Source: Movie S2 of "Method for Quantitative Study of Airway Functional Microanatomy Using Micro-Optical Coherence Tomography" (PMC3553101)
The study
The authors use micro-optical coherence tomography (μOCT), a high-resolution reflectance imaging method, on cultured human airway cells and on excised pig and human trachea, to measure liquid layer depths, cilia and mucus on the airway surface.

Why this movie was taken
It is the example of living, excised pig airway tissue; the methods describe normal tracheas from one-day-old piglets, with no drug treatment mentioned. It is a single panel, a cross-section through the airway wall about 2 µm thick. There is no dye or label: grey level is reflected light, brighter where the sample reflects more. From the top, the caption lists lumen, mucus, cilia with periciliary liquid, epithelium and lamina propria; these labels are not printed in the two frames seen, so exact boundaries are unsure. The printed clock runs from 0 to 1.75 s over 57 frames, about 0.03 s apart. Scale bar 10 µm.

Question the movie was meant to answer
What, if anything, moves at the surface of the excised airway, in which layers, and in what way?

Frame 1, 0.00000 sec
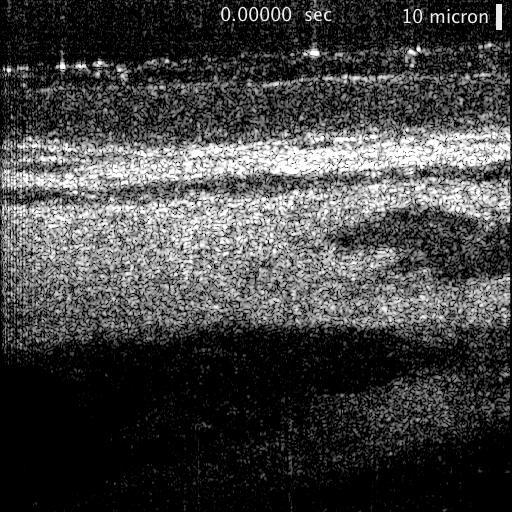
The airway lining here is a self-cleaning surface: ciliated cells beat in a thin, watery periciliary liquid and push the overlying mucus, with whatever it has trapped, along the trachea. In airways generally, cilia are about 6-7 µm long and beat several to over ten times a second, their tips engaging the mucus on the forward stroke and bending low through the liquid on the return. Ion and water transport by the epithelium keeps that liquid deep enough for the stroke. The experiment asks whether this machinery still runs in excised, undrugged piglet trachea; about 30 frames per second should catch typical beating, though only coarsely.

The surface looks intact and layered. Strongly scattering clumps at the lumen edge are probably mucus or ciliary tips. They sit roughly 8-10 µm above a thin reflective line that is probably the apical cell surface, leaving a dark gap about deep enough for upright cilia in liquid. Beneath lies a weakly scattering, roughly 20 µm epithelium, then a bright band, probably the basement membrane region and fibrous upper lamina propria. A darker pocket deeper down could be a vessel or gland. One frame cannot show beating or transport, so both remain open.

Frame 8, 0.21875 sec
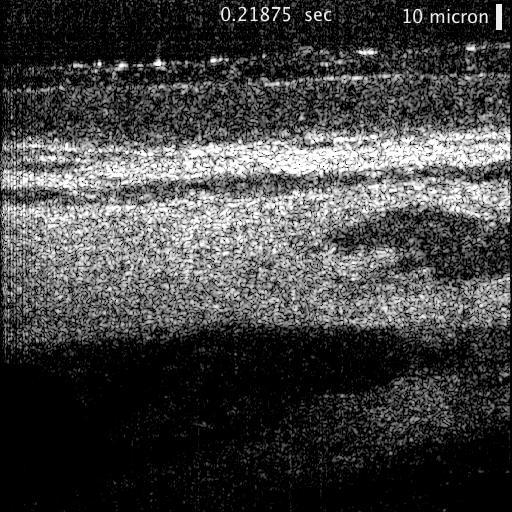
The mucociliary machinery is evidently still running in this excised trachea, because the surface is carrying its mucus along. Scattering clumps at the lumen edge keep their spacing and all advance the same way, about 23 µm in 0.22 s by the clock. Clumps far apart move together, so the mucus behaves as a cohesive sheet. The epithelium and lamina propria do not shift along the surface, which rules out drift of the whole specimen. This corrects my first reading: the brightest clumps are mucus or trapped material, since rooted cilia could not travel this far.

The pace is even: ordinary steps are 2.3-2.6 µm per frame, about 80 µm/s (5 mm/min) if the lateral scale matches the bar. Two steps, at 0.03-0.06 and 0.16-0.19 s, are almost exactly twice that everywhere in the sheet at once. A missing frame explains such exact doubling better than a ciliary surge, so these steps give no beat frequency. Evenness is what many cilia pushing out of phase should produce, though it would also suit passive flow. A dark layer persists beneath the clumps, so the periciliary space has probably not collapsed.

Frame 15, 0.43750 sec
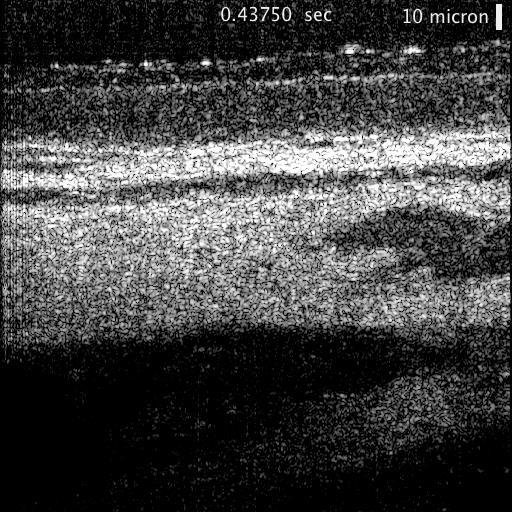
The sheet keeps moving at the same pace. The clumps advance about 18 µm in 0.22 s, near 81 µm/s (4.9 mm/min), in similar steps of about 2.5-2.6 µm per frame. They hold their spacing and follow the slope of the apical surface while the epithelium and lamina propria stay still, so the sheet slides over the tissue rather than deforming.

Smooth transport is what many cilia beating out of phase should produce, with a cohesive, viscoelastic gel averaging their strokes. It does not itself rule out passive flow. Brief scattering streaks, some arc-like, come and go beneath the mucus without travelling with it. They recur at the same few places along the surface, up to about 7 µm above the apical line, which is where rooted cilia should reach. They are therefore probably ciliary tufts that change between frames, although some streaks are barely above speckle and no stroke can be followed. One clump brightens as it travels, probably because more of it enters the thin optical section.

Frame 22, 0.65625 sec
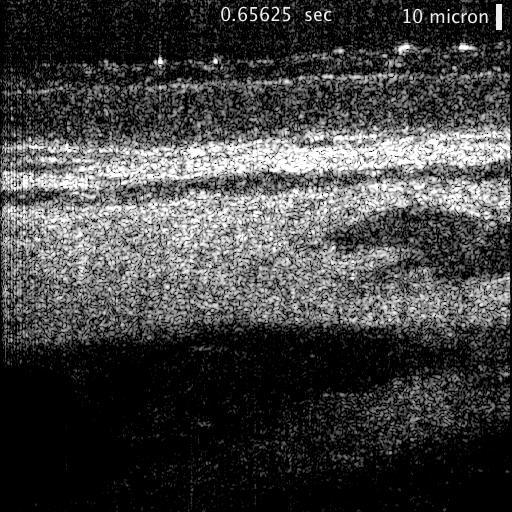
The mucus sheet keeps being carried the same way over stationary tissue, by about 20 µm in this clock interval, and the dark layer beneath it stays open. Most frame-to-frame steps are about 2.2-2.9 µm, the pace seen before, but the one between 0.56 and 0.59 s is twice that, and widely separated clumps make it together. An exactly shared doubling again fits a missing frame better than a coordinated push by many cilia. Without it, the sheet's speed would be unchanged at about 80 µm/s.

The mucus is not uniform: two mid-sheet clumps fade as they travel, while two faint patches upstream brighten without losing step. Material probably enters and leaves the thin section, or turns relative to the light, within a still-cohesive gel. Beneath the mucus, short reflective streaks again appear for a frame or two, probably ciliary tufts, while the apical surface below holds its position to within about half a micrometre.

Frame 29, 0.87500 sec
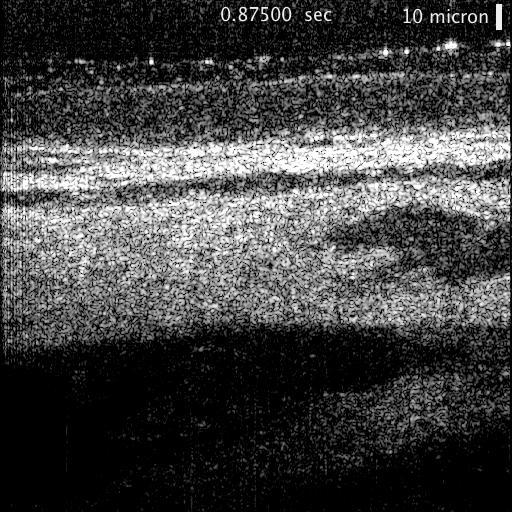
The surface keeps its mucus moving at an almost constant pace. The sheet advances another 18 µm in 0.22 s, about 81 µm/s, in steps of roughly 2.4-2.8 µm per frame and without a doubled one. Steady carriage of about 5 mm/min fits many cilia pushing out of phase beneath a cohesive gel, although their strokes are still not resolved.

The sheet's depth is beginning to vary. Upstream, its surface rises about 1 µm as thicker mucus or liquid enters, while nearer mid-field it stands slightly lower than before, leaving 8-9 µm above the cells.

Cohesion does not mean the contents look constant. Two clumps dim while travelling, one into a diffuse patch, as an upstream clump brightens in step with them, probably because material shifts through the thin section. Midway, an arc-like reflection sits just under the mucus where the dimming clump should be, and it travels with the sheet. Some arcs I called cilia are therefore probably mucus strands hanging below the surface. The tissue does not move along the airway.

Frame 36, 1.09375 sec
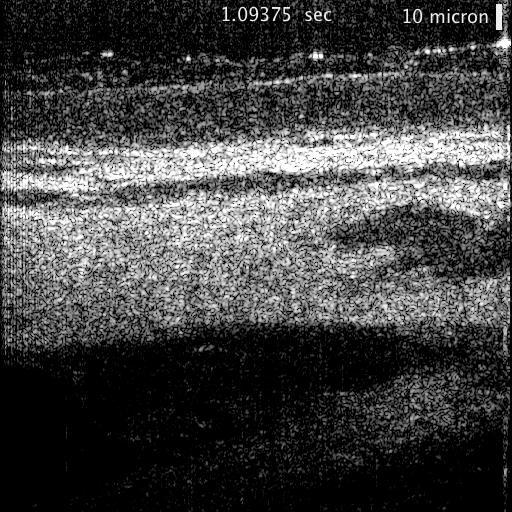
A thicker stretch of surface liquid and mucus rides in from upstream. Its surface clumps stand about 14 µm above the epithelium, where the layer was 9-10 µm deep, and they travel at the sheet's own pace. The swelling is therefore part of the moving layer, not liquid welling up at one place. The tissue beneath it appears to sink by about 1 µm at all depths together, as expected when light crosses more liquid, so no real dent is needed.

The sheet covers about 21 µm in 0.22 s of clock time. Most steps are about 2.5-2.7 µm, but clumps far apart all take one of about twice that between 1.03 and 1.06 s, again most simply a missing frame.

The diffuse mid-sheet patch brightens into a compact clump, so the earlier dimming was probably a change in position or angle, not loss of mucus. Farther downstream, separate clumps give way to a string of reflections, perhaps a strand. Beneath the mucus, a faint oblique reflection recurs near one place on the apical surface while mucus passes. That favours rooted cilia over a travelling strand, but tentatively.

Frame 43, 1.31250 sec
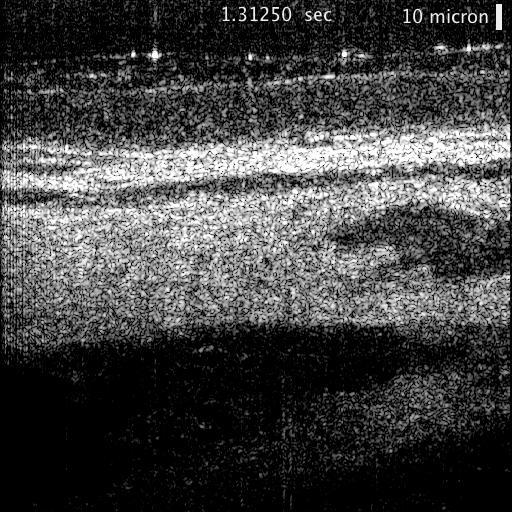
The thick stretch of the layer moves downstream with the mucus, which continues at about 18 µm in 0.22 s (82 µm/s, 5 mm/min) in near-even steps of 2.4-2.7 µm per frame. Clumps on its crest still stand about 13-14 µm above the cells, while farther downstream the layer has thinned to about 8 µm. The apparent 1 µm sag of the tissue travels with the crest, so it remains best explained by refraction. The tissue does not move along the airway, and the sheet still slides over it.

The mucus keeps its pace while its reflective contents change: the former mid-sheet clump fades to a short arc as a neighbour about 6-7 µm upstream brightens, and small beads appear elsewhere, probably scatterers crossing the thin section.

Under the raised mucus, patchy reflections about 6 µm above the apical line are now clearly separate from the surface clumps. They stay in place as the mucus passes, so they are probably ciliary tips. The faint reflection beside one break in the apical surface line also stays put, plausibly a ciliary tuft, although its last upright appearance lies directly beneath a bright clump and may partly be an optical streak. Beating remains unresolved.

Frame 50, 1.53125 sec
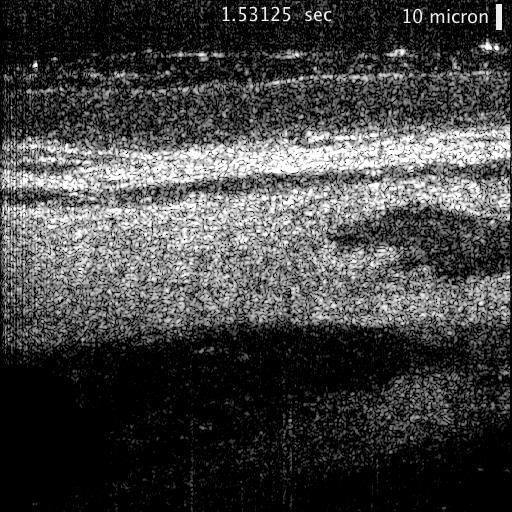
The surface keeps carrying its mucus at a nearly constant pace, about 18 µm in 0.22 s (close to 83 µm/s), with no doubled step. The thick stretch moves on with it, its crest still about 13 µm above the cells. The tissue only appears to sag beneath it.

Fresh mucus is arriving from upstream: a clump enters the section at the sheet's own pace, only about 9-10 µm above the cells, so the layer is thinner again behind the crest. The sharp leading pair flattens into a thin string and other clumps broaden. The cohesive layer probably turns or shifts through the optical plane as it passes.

The faint mark beside the break in the apical surface is still hinted at after the overlying clump has moved some 7 µm on. That weakens my optical-streak explanation and modestly favours a rooted structure, perhaps a ciliary tuft. Upstream, patchy reflections flicker about 6 µm above the apical line in the same places as before, at a plausible height for ciliary tips, but no stroke can be followed.

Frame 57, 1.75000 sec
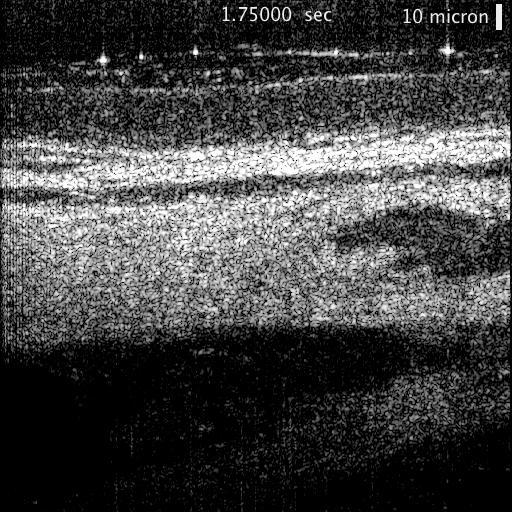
The surface keeps conveying its mucus to the end of the recording, another 18 µm in 0.22 s (near 83 µm/s), in even steps and without a doubled one. Summed over the movie, the sheet travels roughly 153 µm in 1.75 s of clock time. The usual frame-to-frame pace is about 82 µm/s (4.9 mm/min), a little below the clock average of 88 µm/s because four doubled steps probably hide missing frames. The epithelium and lamina propria do not move along the airway.

The contents keep changing as the sheet moves. The thick stretch has reached mid-field, still about 14 µm deep, and its mucus forms a longer string that slopes down toward thinner liquid ahead. The leading clump leaves the section and compact bright beads emerge upstream. The brightest bead is probably not last note's newly arrived clump, which would have had to outrun the sheet; more likely that clump faded as neighbouring material entered the optical plane.

Upstream, patchy, partly arc-like reflections again lie about 4-7 µm above the apical line, where they have stayed while mucus passed. Rooted ciliary tips therefore fit better than mucus strands. Sustained transport over them fits working cilia, though without resolved strokes or a beat rhythm, passive flow is not strictly excluded.

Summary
Ciliated airway epithelium normally keeps itself clean by beating in a watery periciliary liquid and pushing the overlying mucus gel along. This excised piglet trachea behaves like a working example. From 0 to 1.75 s, scattering clumps at the lumen edge all advance the same way, keeping their spacing, while the epithelium and lamina propria do not move along the airway. The sheet covers roughly 153 µm. Its frame-to-frame steps are nearly constant at about 2.6 µm, or 82 µm/s (4.9 mm/min), if the lateral scale matches the bar. Four steps, near 0.05, 0.17, 0.58 and 1.05 s, are exactly doubled across the whole sheet and are most simply missing frames; they raise the clock average to 88 µm/s. Such steadiness fits many cilia beating out of phase beneath a cohesive gel. From about 0.9 s a thicker stretch of the layer, about 14 µm deep instead of 9-10 µm, rides through with the mucus. Beneath the moving clumps, flickering reflections up to about 7 µm above the cells stay in place, probably ciliary tufts, but no stroke is resolved. Clumps fade, brighten and join into strings throughout, as material probably crosses the thin section.

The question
The movie answers this partly. Mucus clearly moves: the layer slides one way, as a cohesive sheet at an almost constant pace. The epithelium and lamina propria do not travel; they only appear to sag by about 1 µm beneath the thick stretch, as refraction predicts. The layer between behaves differently from both. Reflections about 4-7 µm above the apical surface do not travel with the mucus, yet they vary from frame to frame more than the tissue does. That is where rooted, moving cilia should lie. I could not follow a beat or obtain a frequency: any rhythm in this layer was no clearer than in the tissue below, and the recording is short and coarsely sampled. Cilia are therefore the likely motor, inferred from sustained transport and fixed reflections at their height; passive flow is not strictly excluded.

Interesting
1. The airway liquid is not uniformly deep. A swelling enters upstream at about 0.9 s, reaches about 14 µm, and travels downstream at the sheet's pace, with thinner liquid (about 7-8 µm) ahead of it. The tissue beneath shifts by about a third of the surface rise at all depths, the optical delay expected of watery liquid. High confidence in the swelling, low in whether it is extra gel or extra liquid. Volumetric scans with tracer beads would test this.

2. Patchy reflections stay about 4-7 µm above the apical surface while the raised mucus passes several micrometres higher. They fit ciliary tips; in ferret trachea this imaging method gives periciliary depths of about 5.6-6.6 µm (PMC11444503). If the tips do not reach the surface clumps, they must drive them through gel or liquid in between, or neighbours pull the sheet along. Moderate confidence that they are rooted, low in the coupling. Faster imaging with frequency analysis, before and after stopping cilia, would distinguish these.

3. Beads and strings appear and fade while keeping the sheet's pace. The mucus may contain strands moving obliquely or turning. Moderate confidence in the changes, low in structure. Labelled mucins imaged from above would test this.

